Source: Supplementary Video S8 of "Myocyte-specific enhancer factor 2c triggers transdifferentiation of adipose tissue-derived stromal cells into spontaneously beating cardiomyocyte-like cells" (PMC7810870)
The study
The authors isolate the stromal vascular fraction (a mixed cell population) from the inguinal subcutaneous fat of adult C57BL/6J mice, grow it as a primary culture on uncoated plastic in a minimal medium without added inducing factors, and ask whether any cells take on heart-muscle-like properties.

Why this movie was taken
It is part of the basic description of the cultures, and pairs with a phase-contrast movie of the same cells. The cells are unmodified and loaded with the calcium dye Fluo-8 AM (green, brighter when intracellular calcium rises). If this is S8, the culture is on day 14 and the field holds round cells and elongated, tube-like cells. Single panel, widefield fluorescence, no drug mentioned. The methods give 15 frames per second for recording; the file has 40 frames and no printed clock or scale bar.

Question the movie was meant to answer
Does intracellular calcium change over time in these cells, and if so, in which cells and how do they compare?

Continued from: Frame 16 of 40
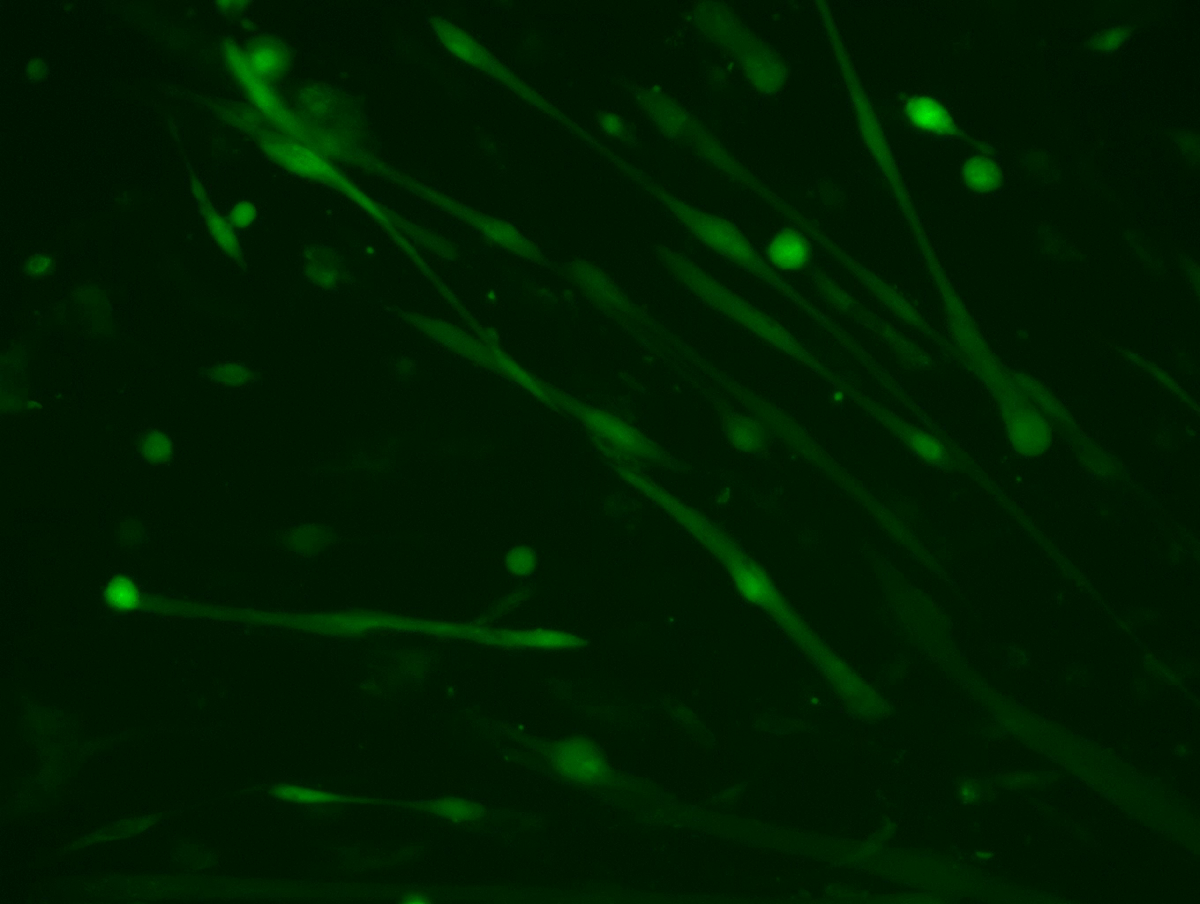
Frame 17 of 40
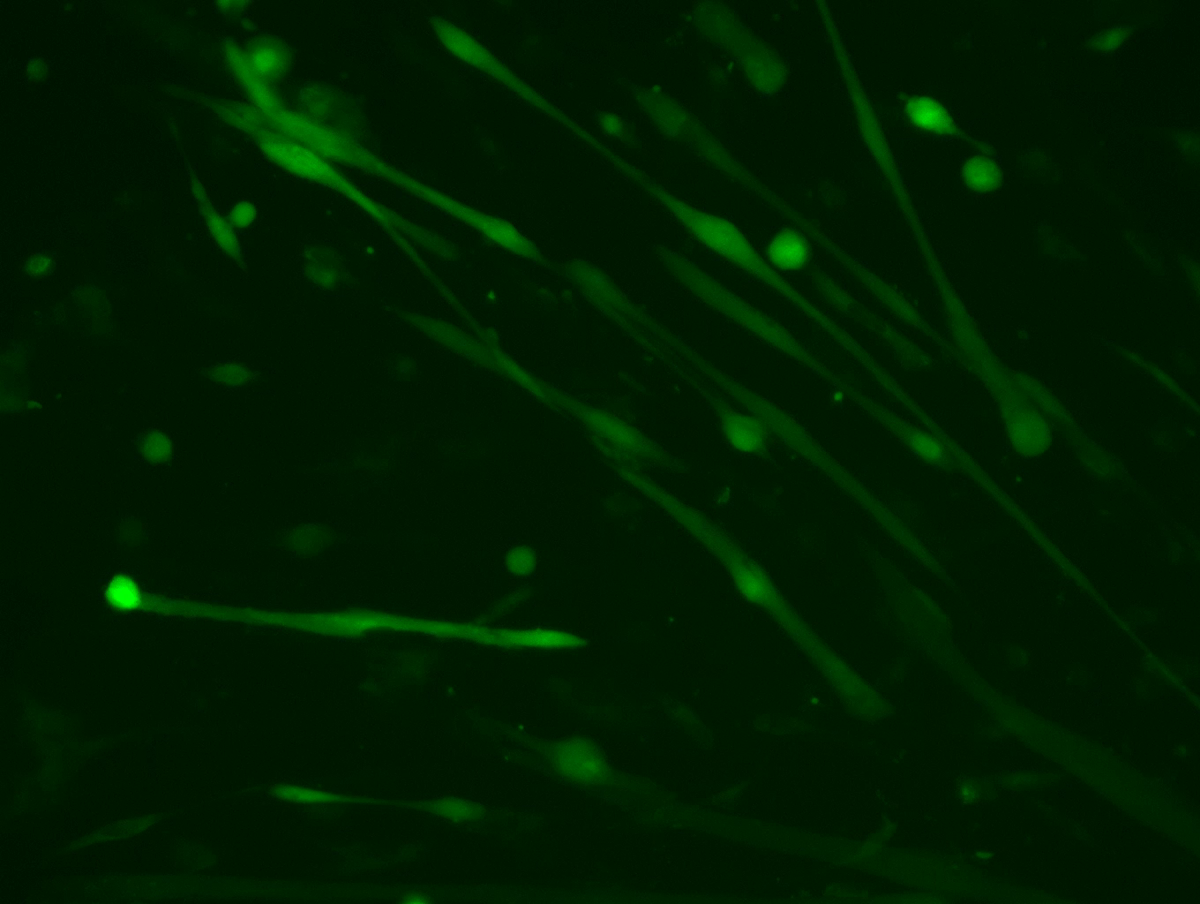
Several cells fire in the same frame interval: the tube running out of the crowded cluster, the broad faint tube mid-culture with the slim round-ended cell against it, and the long thin cell, out to its far tail. The separate long tube with a rounded end, which began one frame earlier, makes most of its rise now, along its whole length; its end rises with its shaft, so the two are one cell or tightly coupled. The plump cluster cell also climbs further. A lamp flash cannot explain this, because the coupled chain keeps dimming, the tailed, rounded cell falls back and the other round cells hold steady.

The cluster tube refires about four frames after its last rise, without the chain, so it needs no trigger from there. It does lie end to end with the broad tube, and both also rose within a frame of each other near the start. Coupling is possible, but the cluster tube fired in between with no clear response from the broad tube, so conduction would have to fail at times. The distant tube started earlier, so its overlap with the others probably reflects coincidence between independent pacemakers.

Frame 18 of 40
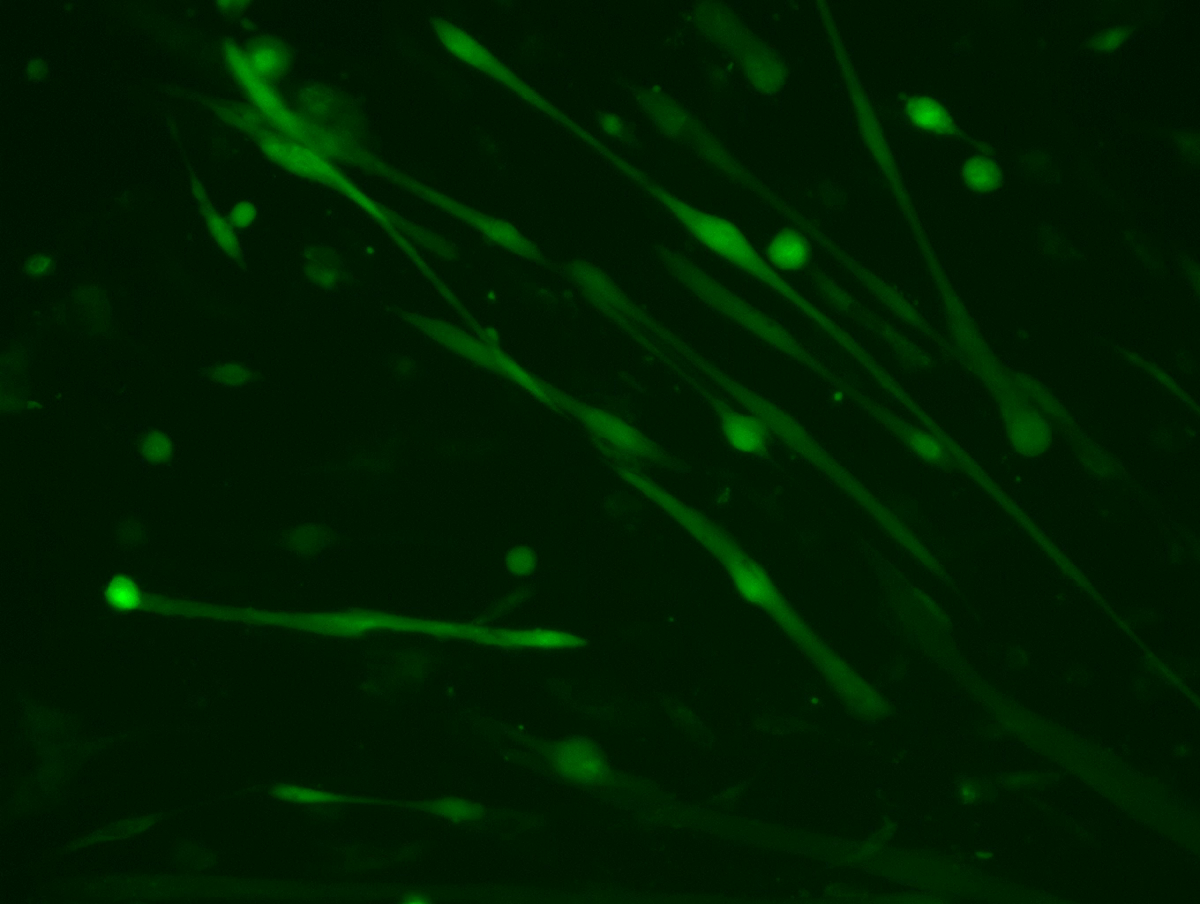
The coupled chain fires a third time: its thin crossing cell, the spindles beyond it and the wide tube at the end all gain calcium within one frame. The joint pattern has now repeated in the same cells, but this onset comes five frames after the last rather than seven, about 330 ms if the file keeps 15 frames per second. The chain is therefore rhythmic but irregular, and my two per second was only one interval.

The tube running out of the crowded cluster does the opposite, losing much of its signal one frame after firing, which confirms its fast clearance. Its firing just ahead of the chain could mean a weak, delayed connection. However, they rose in the same frame at the two earlier onsets, so the lag is not fixed and two independent pacemakers fit as well.

The broad mid-culture tube, its slim round-ended neighbour and the long thin cell climb further, so their release lasts longer than one frame, perhaps as repeated firings that add up. The isolated tube with the rounded end is past its peak and clearing. The tailed, rounded cell keeps fading, and the other round cells remain steady.

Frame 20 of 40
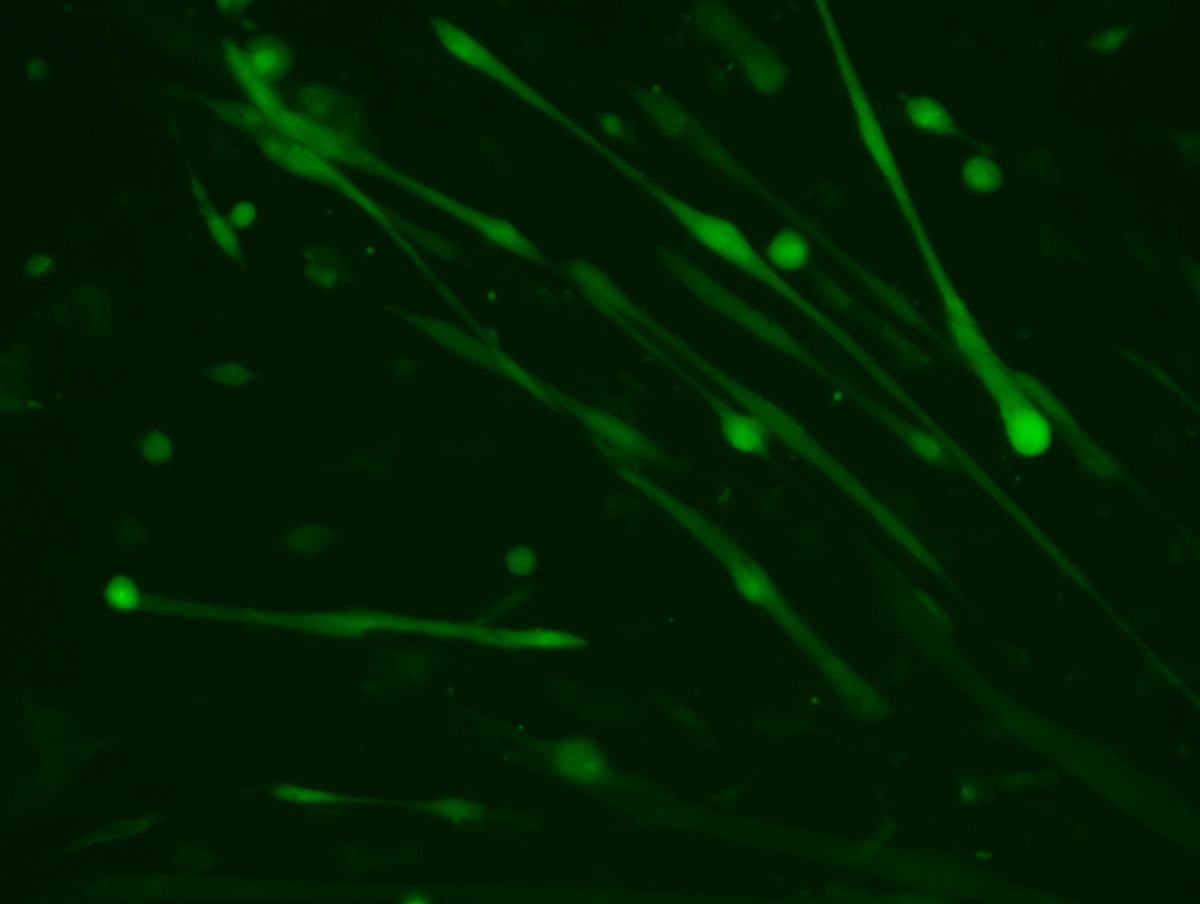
The long tube ending in a bulb breaks its pause and fires: shaft, wide body and bulb gain calcium together in one frame and climb further in the next. Its last small rise was about nine frames ago, about 600 ms at 15 frames per second, after gaps of four and two frames, so this pacemaker is very irregular. The long rest probably let its store refill, which fits the larger release now. The slender cell against the bulb rises in the same two frames, a further shared event, which would suit gap-junction coupling.

The tube running out of the crowded cluster refires first, only two frames after its last rise and one frame after the chain's onset. The broad mid-culture tube end to end with it, already raised, gains calcium again one frame later, together with its slim neighbour. A connection between the cluster tube and the broad tube is possible, but the order differs from their first match, where the broad tube led, so any conduction is not fixed in direction. The chain is already losing calcium as they rise, which favours a separate rhythm there. The tailed, rounded cell keeps fading, and the other round cells remain steady.

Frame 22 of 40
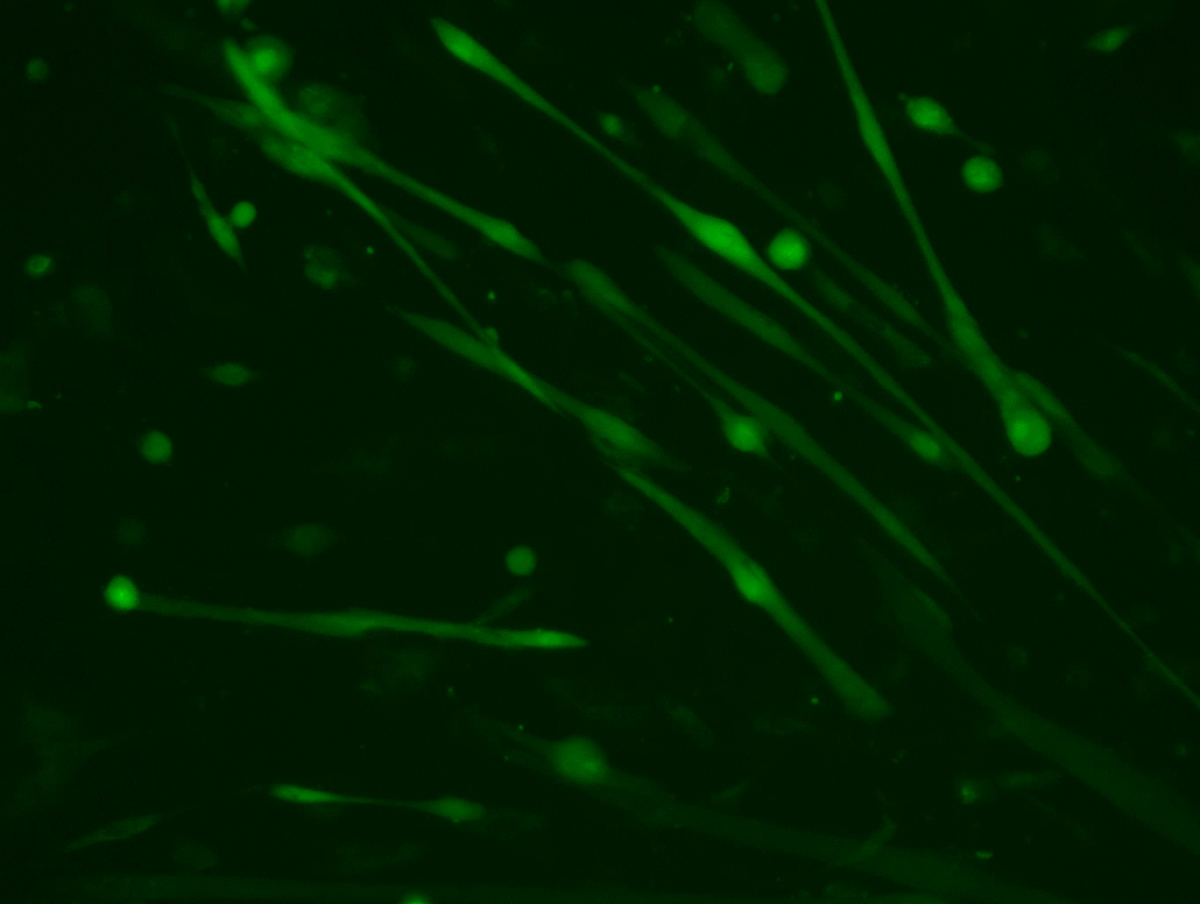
The coupled chain fires a fourth time: its calcium falls for one more frame, then its thin crossing cell, spindles and the wide tube at the end gain calcium together. The onset comes four frames after the last, about 270 ms if the file keeps 15 frames per second, following intervals of seven and five. The chain may be speeding up, though three intervals cannot separate that from irregular firing.

The tube running out of the crowded cluster dims sharply, then refires in the same frame as the chain, three frames after its last rise. The broad tube end to end with it climbs slightly for one frame and then drops sharply just as the cluster tube fires, together with its slim neighbour. If those two are coupled, conduction failed here, perhaps because the broad tube was refractory after a rise lasting several frames.

The bulb-ended tube loses calcium along shaft, body and bulb, with an obvious drop in the first frame, so its early clearance can be fairly fast. The tailed, rounded cell goes on fading slowly, and the other round cells remain steady.

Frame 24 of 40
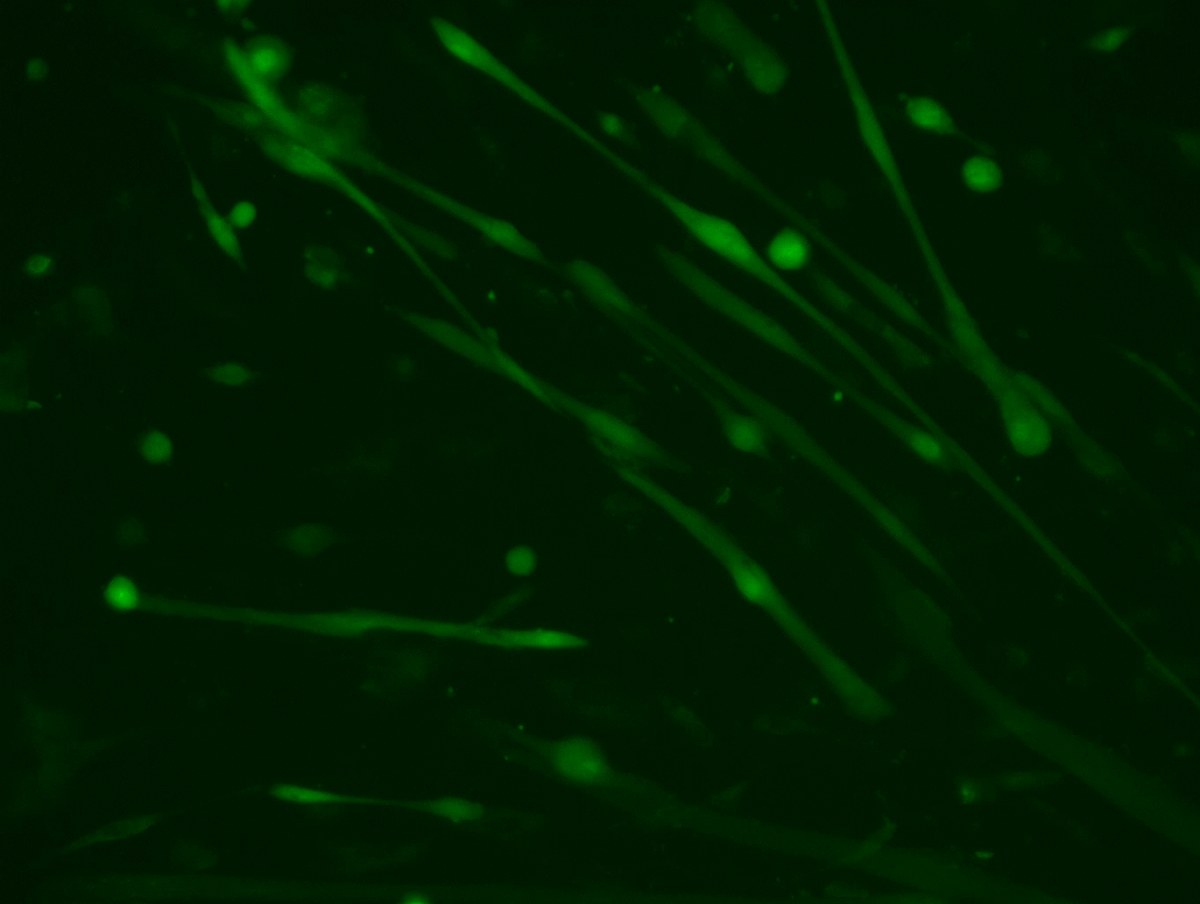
The firing cells are all clearing calcium, and I see no convincing new transient. The broad mid-culture tube and its slim round-ended neighbour fade together, the bulb-ended tube keeps losing signal from shaft, body and bulb, and the chain starts to dim after its fourth firing. The tube running out of the crowded cluster also falls over both frames without refiring. This is a true lull. It probably reflects several independent rhythms reaching their decay phases together, since no common trigger preceded it.

The isolated tube with the rounded end is still slightly above its resting level seven frames after its peak, so it clears more slowly than the cluster tube, perhaps because its release was larger or its SERCA and exchanger activity is weaker. In the long thin cell, body and far tail lose similar shares of their signal, about a fifth to a quarter, as expected if clearance works along the whole cell. The tailed, rounded cell also keeps fading, but the other round cells remain steady, so bleaching cannot explain the loss.

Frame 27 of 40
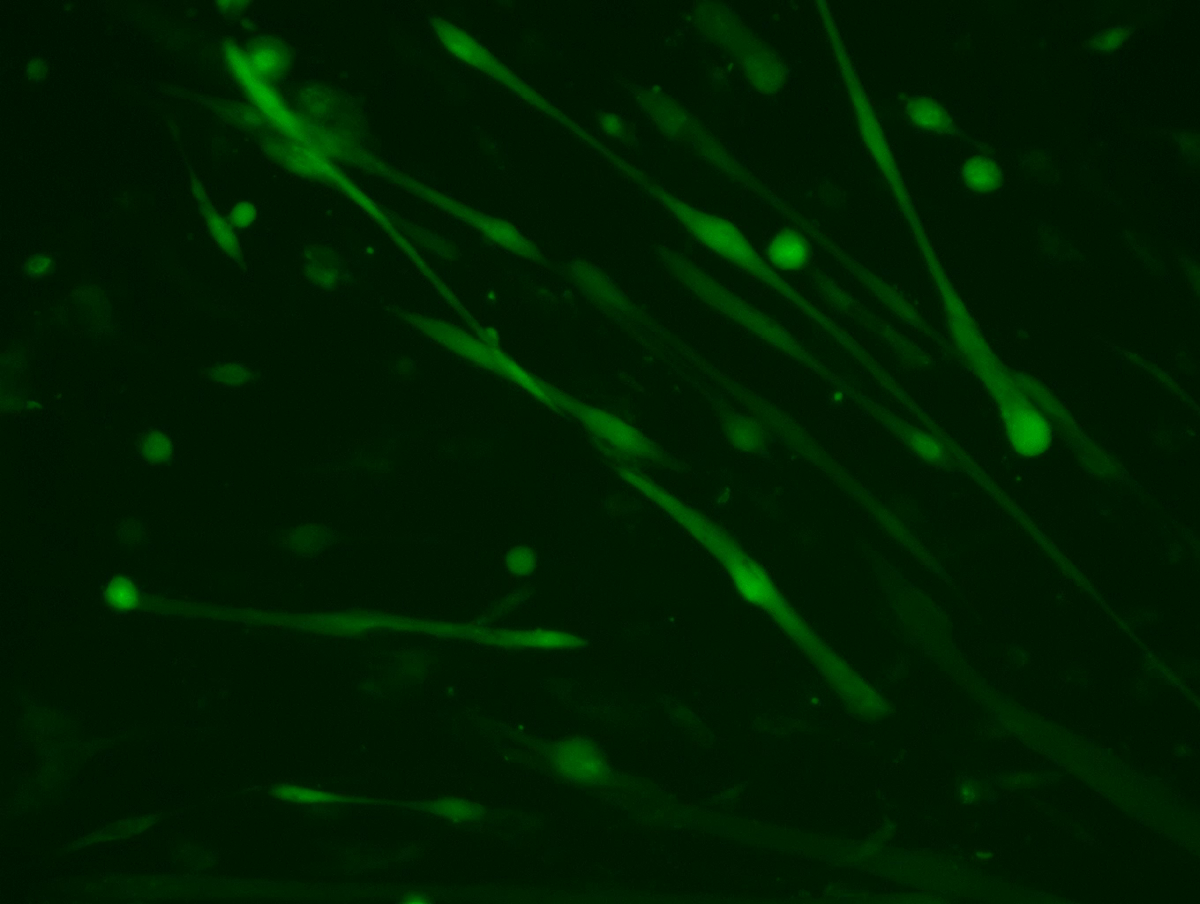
The coupled chain fires a fifth time, ending the lull: its thin crossing cell, the spindles and the wide end tube lose calcium for two frames, then all rise together within one. The interval is five frames, about 330 ms at 15 frames per second. After seven, five and four, that points to irregular pacing rather than the steady acceleration I considered.

The tube running out of the crowded cluster fires one frame earlier and is already dimming. It has now fired with or just before all five chain onsets, which revives the case for intermittent coupling, although it fires so often that chance could still explain this. The broad tube end to end with it keeps fading. A refractory state is a weaker explanation now, about five frames after that tube's peak, so any connection there is probably unreliable.

The bulb-ended tube also fires, along shaft, body and bulb, in the same frame as the chain. Earlier firings were out of phase, so this is probably coincidence. The tailed, rounded cell nears its lowest level so far, and the other round cells remain steady.

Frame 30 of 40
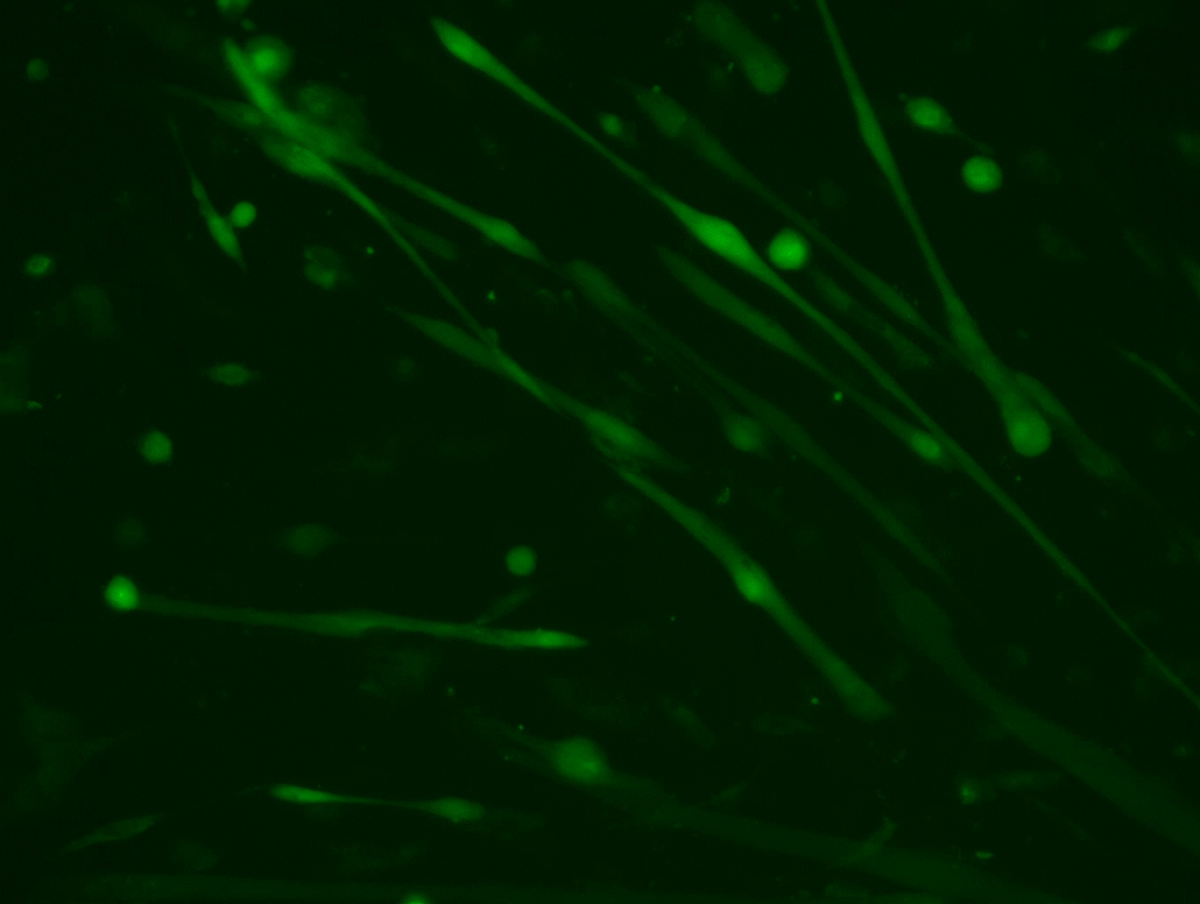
The tube running out of the crowded cluster fires again while the coupled chain is clearing calcium, so this transient was not triggered by the chain. The tube loses signal for one frame, brightens along its whole length in the next and is fading a frame later. It last fired three frames before, about 200 ms at 15 frames per second. With so short a cycle, it would often coincide with chain firings by chance, which weakens the coupling I revived. The broad tube end to end with it gives no clear response.

The chain holds its peak for one frame, then its thin crossing cell, spindles and wide end tube dim together, with the largest drop two frames after onset. Common timing fits linked cells. The first spindle loses about half of its rise in that drop and the wide end tube about a third, so their clearance differs, which suits coupled cells better than one shared cytoplasm.

The long thin mid-culture cell fires in the same frame as the cluster tube, then rises further, body and tail, over a second frame, another stepped rise. No contact between those two is visible, so coincidence is likely. The bulb-ended tube fades, the tailed, rounded cell is low and still drifting down, and the other round cells remain steady.

